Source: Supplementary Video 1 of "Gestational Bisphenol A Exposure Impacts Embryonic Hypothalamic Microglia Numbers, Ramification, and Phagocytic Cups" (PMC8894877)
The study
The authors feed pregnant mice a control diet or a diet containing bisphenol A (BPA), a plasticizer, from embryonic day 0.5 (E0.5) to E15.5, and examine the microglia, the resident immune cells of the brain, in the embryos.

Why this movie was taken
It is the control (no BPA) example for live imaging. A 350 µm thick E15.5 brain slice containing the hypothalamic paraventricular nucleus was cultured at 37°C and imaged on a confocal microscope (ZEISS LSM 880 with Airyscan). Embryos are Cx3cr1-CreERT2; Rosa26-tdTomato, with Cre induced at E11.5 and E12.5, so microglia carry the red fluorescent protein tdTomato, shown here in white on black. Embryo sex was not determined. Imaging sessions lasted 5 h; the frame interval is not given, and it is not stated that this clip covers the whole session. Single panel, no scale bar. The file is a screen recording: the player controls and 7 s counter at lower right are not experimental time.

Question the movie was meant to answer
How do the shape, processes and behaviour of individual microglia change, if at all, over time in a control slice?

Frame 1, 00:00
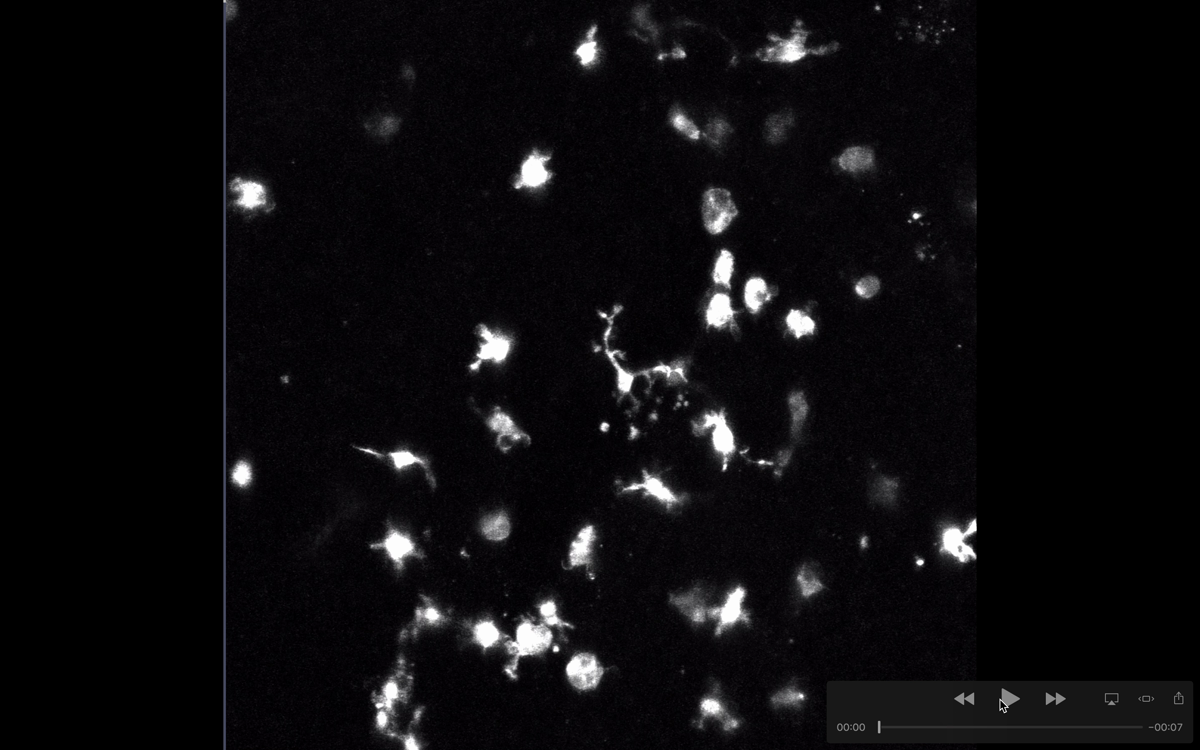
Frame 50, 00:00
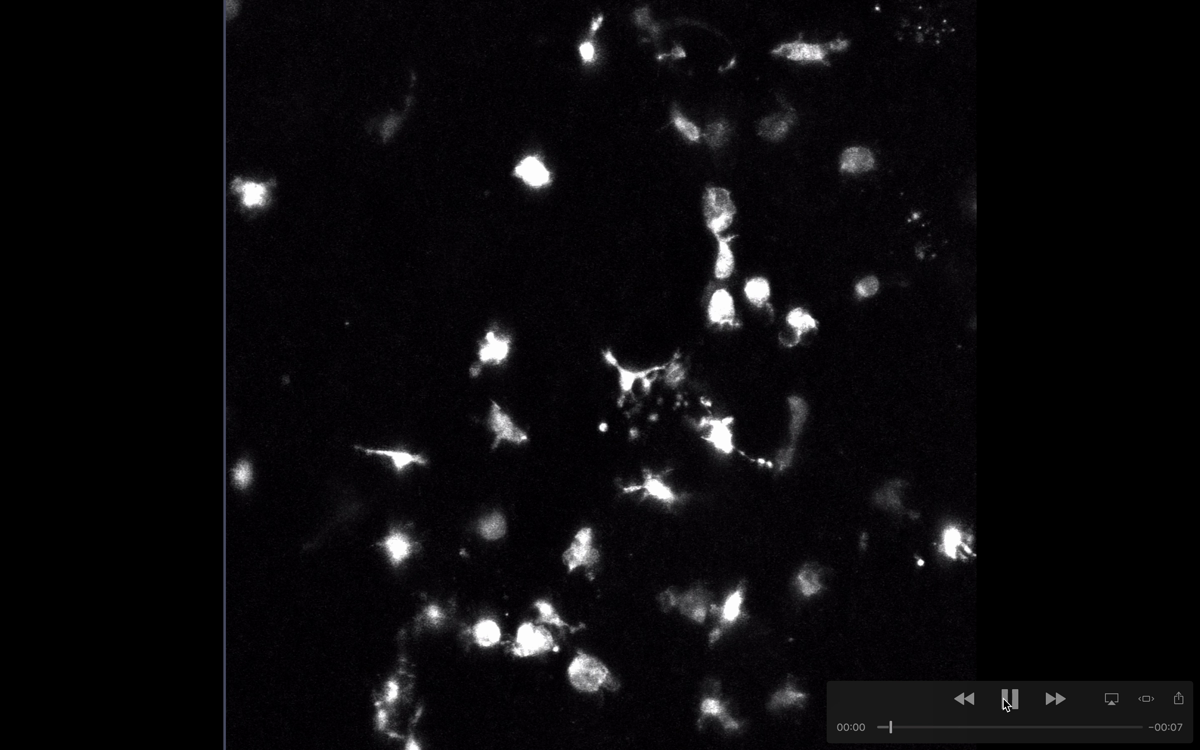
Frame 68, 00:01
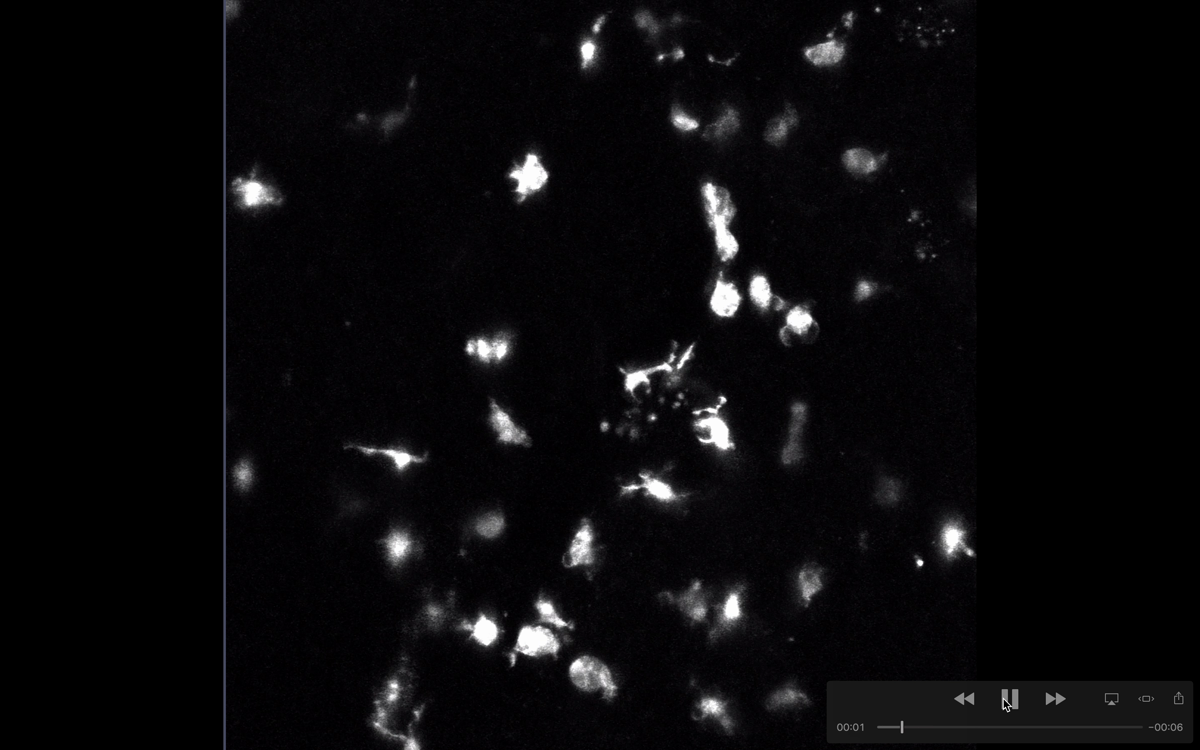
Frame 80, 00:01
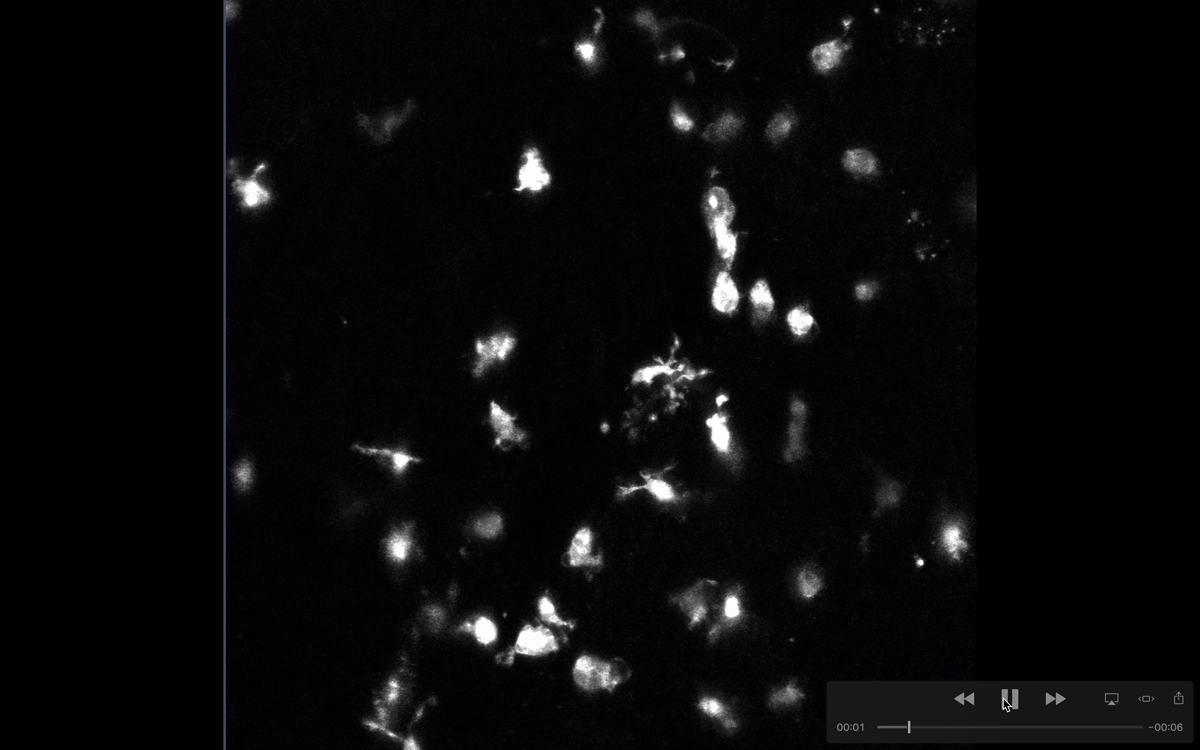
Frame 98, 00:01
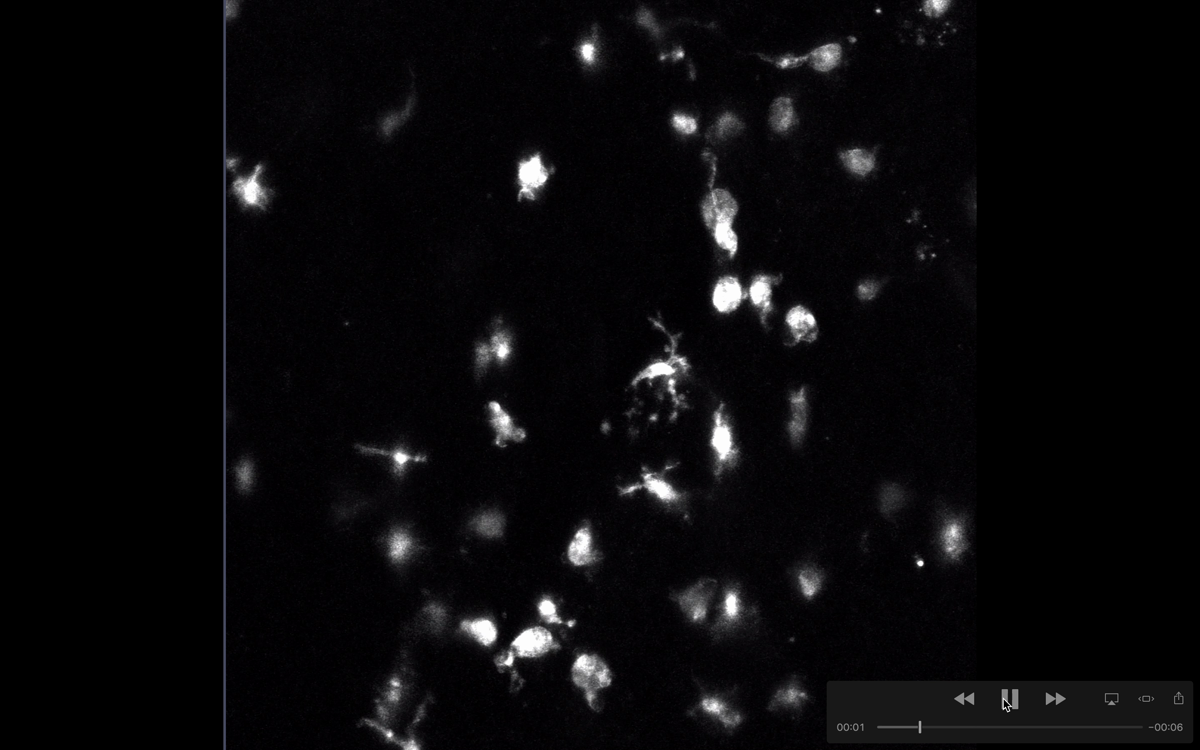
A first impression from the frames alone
A vacuole-filled microglia loses its dark compartments, becomes a smooth sphere, then cleaves. Seen: the cell shows several dark compartments and side lobes in early frames. They become less distinct after about 184. The cell is a smooth, evenly filled sphere from about 236 to 301 and has two lobes by about 315. Inference: one cell may pass from a vacuolated, possibly phagocytic state through compartment loss and mitotic rounding into division. Whether embryonic microglia clear or shrink vacuoles before dividing would be a useful link between uptake and proliferation. Compartments faded and returned earlier, so focus could contribute.

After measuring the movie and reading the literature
A patchy microglia rounds up and divides
In a control embryonic mouse brain slice, one microglia with faint dark patches becomes a smooth ball for about ten images and splits in two, but the movie cannot show that it emptied digestive vacuoles before dividing.

What the claim needs and lacks comes first: a chromatin label, a lysosome or cargo label and a z-stack. None exists here, and the case is one cell.

That cell, at the lower end of the central group, almost certainly divides. The movie has about 70 distinct images. In the first half the cell is a motile amoeboid microglia that extends and withdraws lobes and cups. From frame 247 to 301 it is a process-free disc, then furrows at 307 and is two-lobed by 313. The long axis jumps from 40 to 54 pixels and a waist remains. Both lobes send out processes, though they stay touching. A search for round outlines finds five episodes in this movie, and only this one leads to two lobes; Video 2 gives two, neither leading to division.

The other half, a vacuole-filled cell that empties before dividing, is weak. One crisp ring-bounded hole is visible, in the first few images; the rest are shallow patches that could include the nucleus. Dark-patch contrast falls from 0.19 early to 0.09 late in the sphere, against 0.18 in a vacuolated neighbour. But it has fallen to 0.11 well before rounding and climbs to 0.17 just before the sphere. With a second centring method it is already at sphere level while the cell still sends out processes. So the fade is not tied to rounding, and this also counts against mixing of nucleus and cytoplasm at mitosis as its only cause. Daughters regain contrast only in part and dip again at the end.

Simple display effects do not explain it. The outline stays sharp, and nine other cells show no shared fall, although several were saturated early. Compartments just out of plane remain possible, since a neighbour dims and blurs.

The source paper uses these movies for ramification and cups; the passages read and Figs 1, 3 and 4 report no division or vacuole loss. Fig 3A shows this cell without comment. Fig 4G matches, by eye, another cell here at 2 min per image, so the sphere lasts about 20 min, or about 43 min if the clip spans 5 h.

In zebrafish, none of 12 tracked microglia lost its vacuoles in 24 h, and cultured macrophages divide with cargo and share it out. What is seen is one ordinary division. Why its texture faded is untested.

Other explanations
Main causes of the fading other than the best explanation's mix overlap with it, so these figures do not sum to one.
1. Regulated clearance or shrinkage of phagocytic vacuoles before mitosis (about 6%). For: one ring-bounded hole early; lower average contrast before division. Against: fade already present while the cell is motile, reversed at u30-34; no compartment followed shrinking; no cargo or lysosome label; 1 cell only.
2. Compartments leave the optical plane (about 20% as the main cause). For: single view, possible plane drift, reversibility. Against: outline equally sharp; no shared fall in 9 other cells. Neither excludes holes above or below the plane.
3. Bleaching or clipping (about 3%). Against: contrast is normalised, recovers at u30-34 and partly in dimmer daughters; clipping should hide early holes.
4. Overlapping cells separating, or a lobed single cell (about 5%). Against: one near-circular outline for 10 images, abrupt furrow, two lobes each with processes; but final separation is not seen, as the lobes remain touching to the end.
5. Dying cell. Against: no burst or fragments; both lobes active to the end.

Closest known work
Nearest: PMC11524473 (opened): zebrafish embryonic microglia with label-free inclusions tracked every 5 min for 24 h; none went from vacuole-containing to vacuole-free (4 animals, n = 12 cells); labelled cells had died or divided. Same: developing microglia, cytosolic label, live tracking. Differs: fish; no vacuole record through a division in the passages read. What is left as new here is only one mouse cell filmed through rounding and cleavage with its patches visible.
PMC2535564 (opened): macrophage-like cells divide with ingested yeast or beads and share the cargo. Differs: culture, durable cargo. Shows emptying is not required.
PMC3430961 (opened): 30.8% of J774.1 macrophages underwent mitosis in 6 h on film. Same: macrophage division is common. Differs: cell line.
PMC7201702 (opened): same tissue, CD68 in fixed microglia; no division in the passages read.
PMC3441342 (search abstract only): amoeboid microglia are proliferative, phagocytic and migratory.
No report of vacuole loss before microglial division was found; searches match titles and abstracts only.

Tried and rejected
First crop missed the cell. Full explanation by bleaching or in-plane blur rejected. The noise surrogate does not separate stages. Daughter values in checks are affected by the cleft or centring, so only a check is used for daughters. A second division in this movie was not found: the upper-left stretched cell re-merges and the upper-right pair is already paired early; the 4 other round episodes do not become two-lobed in the sheets. In Video 2 a round cell that flattens into a bright bar near v48-51 looked mitotic, but it returns to one round cell.

